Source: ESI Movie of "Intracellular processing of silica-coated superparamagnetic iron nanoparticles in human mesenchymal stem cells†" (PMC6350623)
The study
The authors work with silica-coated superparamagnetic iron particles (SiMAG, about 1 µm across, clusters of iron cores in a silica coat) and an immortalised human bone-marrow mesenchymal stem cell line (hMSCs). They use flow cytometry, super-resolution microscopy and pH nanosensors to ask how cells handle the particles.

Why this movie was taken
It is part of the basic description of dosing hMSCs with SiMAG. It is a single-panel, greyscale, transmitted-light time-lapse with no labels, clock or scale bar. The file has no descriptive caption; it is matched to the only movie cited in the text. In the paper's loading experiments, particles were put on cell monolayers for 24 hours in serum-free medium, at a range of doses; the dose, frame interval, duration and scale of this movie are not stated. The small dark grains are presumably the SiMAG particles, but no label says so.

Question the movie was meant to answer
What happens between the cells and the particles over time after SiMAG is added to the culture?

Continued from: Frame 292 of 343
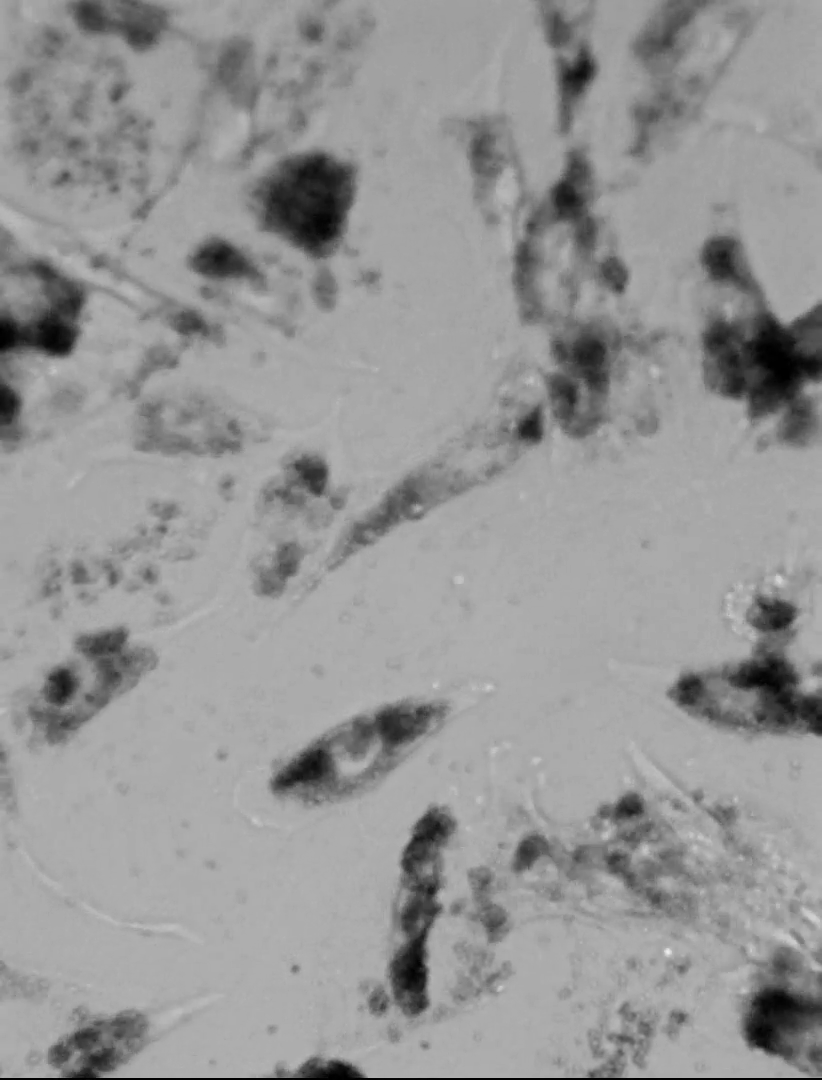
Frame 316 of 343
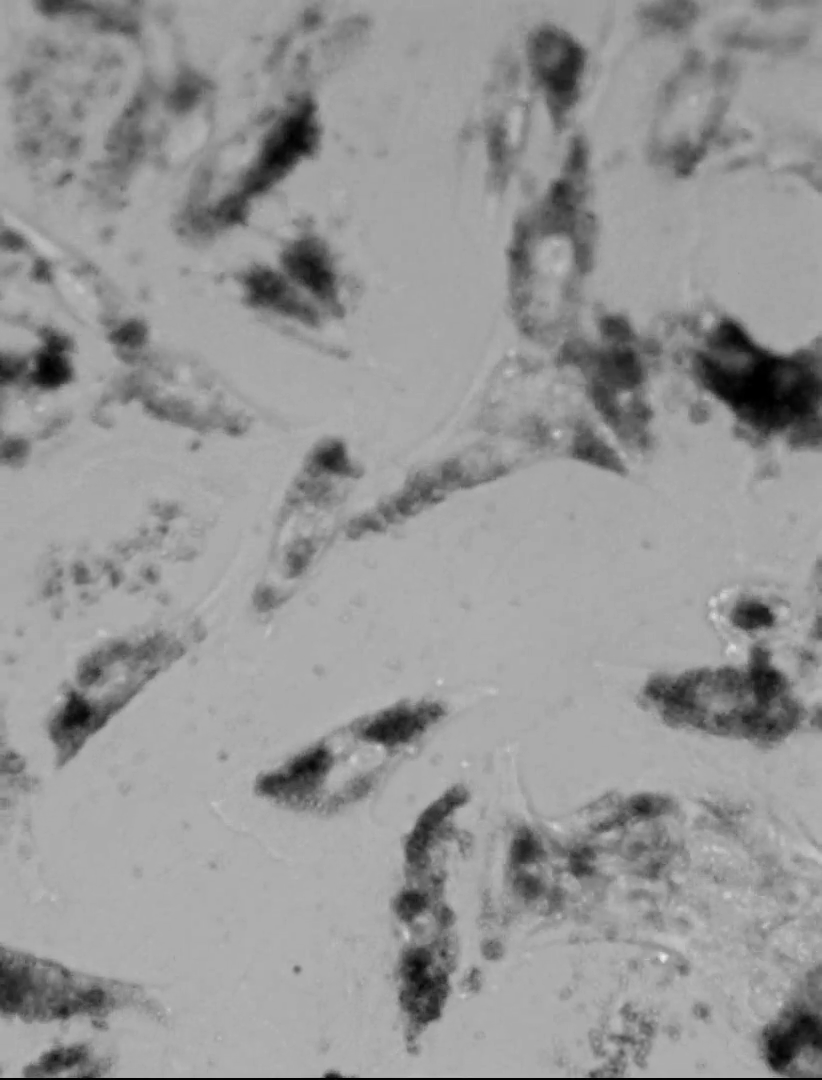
The densely loaded stem cell mass at upper left comes apart rather than rounding further. It stretches and pinches within the first third of the interval, then its upper part elongates into a slanting rod with a paler flank while a separate load from the left moves in beside its lower lobe. No paired, refractile lobes appear, so overlapping cells separating is at least as likely as division, and mitotic rounding now looks less certain.

Near the top, a spindle-shaped cell quickly rounds around a bright centre, then dulls without a visible split; transient retraction or division seen end-on could explain this. The diagonal cell fans out a thin, nearly grain-free lamella with taut, concave edges, but carries a dark knot to its far corner, so grains are not always held rearward. The cell at its lower end packs grains at both ends of a clear oval, again suggesting perinuclear gathering.

Cells clear more of the lower-middle island's upper part, as clusters join the neighbouring spread cell. Uptake remains unproven.

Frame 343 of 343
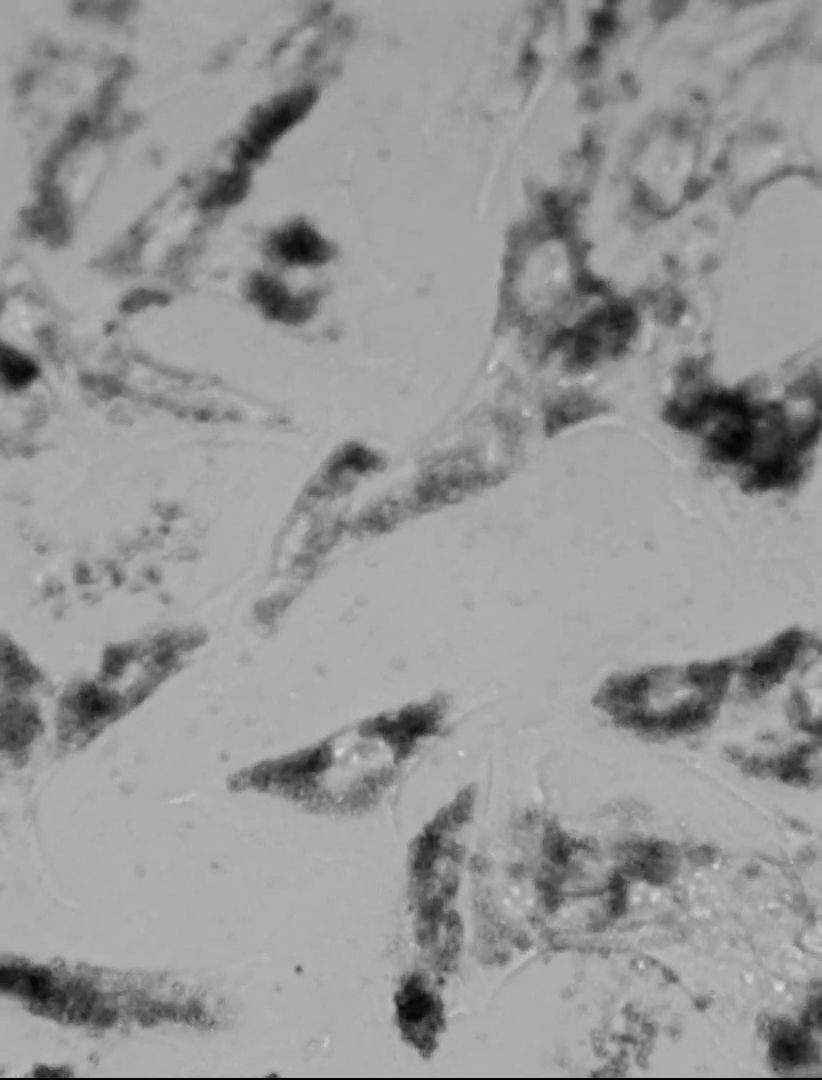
The stem cells end the movie still moving and stretching, and they keep most of their gathered grains with them. At the right, the small bubbling body joins the main load through a dark stalk; its frothy margin dies away by about mid-interval, and its clump then lengthens beside the main load, which encircles a clear oval. A small blebbing cell, or part of one, settling and respreading fits this better than capture of new grains.

Near the top, a loaded cell moves away, drawing grains into a long strand that thins into beads, probably along a stretched tail. The diagonal cell's lamella narrows but keeps its corner knot. At upper left, a pale gap opens between two facing clumps; these are the two loads that had met there, so separation of neighbours fits better than a late division.

The remaining middle-left and bottom islands stay dispersed, consistent with contact-limited collection. Other work with SiMAG-type particles in mesenchymal stem cells found them inside endosome-like structures near the nucleus (PMC5573958). Perinuclear packing and long retention make the same likely here, but this movie cannot separate internal grains from firmly surface-bound ones.

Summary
The mesenchymal stem cells act as crawling harvesters. Thin, probably actin-driven margins contact settled grains (presumably SiMAG), and the cells drag them into dense loads, probably by membrane sticking and rearward actin flow. Grains lie dispersed around the cells at frame 1. By frame 44 the cells have stripped nearby ground and built clumps along their margins, while islands out of reach stay dispersed. The part of the field with grain or cell texture falls from nearly all at the start to about two-thirds by frame 121 and under half by about frame 217, then levels off. From about frame 137 much of the activity is reshaping, dividing and rejoining loads already held, alongside local harvesting. Six divisions are apparent: two near frames 46–48, then near frames 86, 206, 222 and 226. Daughters respread, and some keep grains. The lower-middle island holds until about frame 157, is then eroded by a loaded cell along its flank to roughly half its area by frame 217, and shrinks further to the end. By frame 343 many cells are elongated, with grains packed around clear, probably nuclear, ovals. Frame interval is unknown, so rates cannot be given in hours.

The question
The movie answers this partly. It clearly shows that the cells gather grains, compact them, carry them while migrating and keep most of them to the end; frames 1, 44, 120 and 343 show this best. It also shows loaded cells dividing (frames 84–100 and 200–212). Local clearance beside cells, with distant islands persisting, argues against spontaneous clumping as the main cause. The movie does not show engulfment. Clear ovals ringed by grains (frames 237 and 343) make uptake likely, and related particles in these cells were found in endosome-like structures near the nucleus (PMC5573958), but transmitted light cannot separate internal grains from firmly surface-bound ones, or reveal endosomes, lysosomes or pH. Without unexposed controls, it cannot show whether the load alters cell behaviour.

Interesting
First, loads are divided outside mitosis as well as at it. A strip of grains leaves the right-hand load with a ruffling lobe (frames 98–110) and the small clump it becomes rejoins that load near frame 170; when a tether snaps near frame 236, a knot of its grains recoils onto a neighbouring cell. Dark material also looks unequal between daughters near frames 224–237. Sister and neighbouring cells could thus differ in dose; confidence is moderate for the movements, low for unequal inheritance, because cells overlap and rounding darkens loads. Earlier work found particle load diluted as such cells divide (PMC5573958). Labelled particles and membranes, imaged in 3D, would measure each share.

Second, grains often stay around the clear oval while thin lamellae extend nearly empty (frames 237–343). Dynein-driven transport or surface actin flow could do this; confidence is moderate for the pattern, low for the cause. Nuclear and lysosomal dyes, a surface-quenching assay, and separate dynein and actin inhibition would distinguish them.

Third, cells strip ground by contact, and an already loaded cell still harvests the lower-middle island from about frame 160. Capture may therefore be limited by encounter rather than saturation, making dose uneven between cells; confidence is moderate. Tracking per-cell load against area swept, at several doses and with migration blocked, would test this.

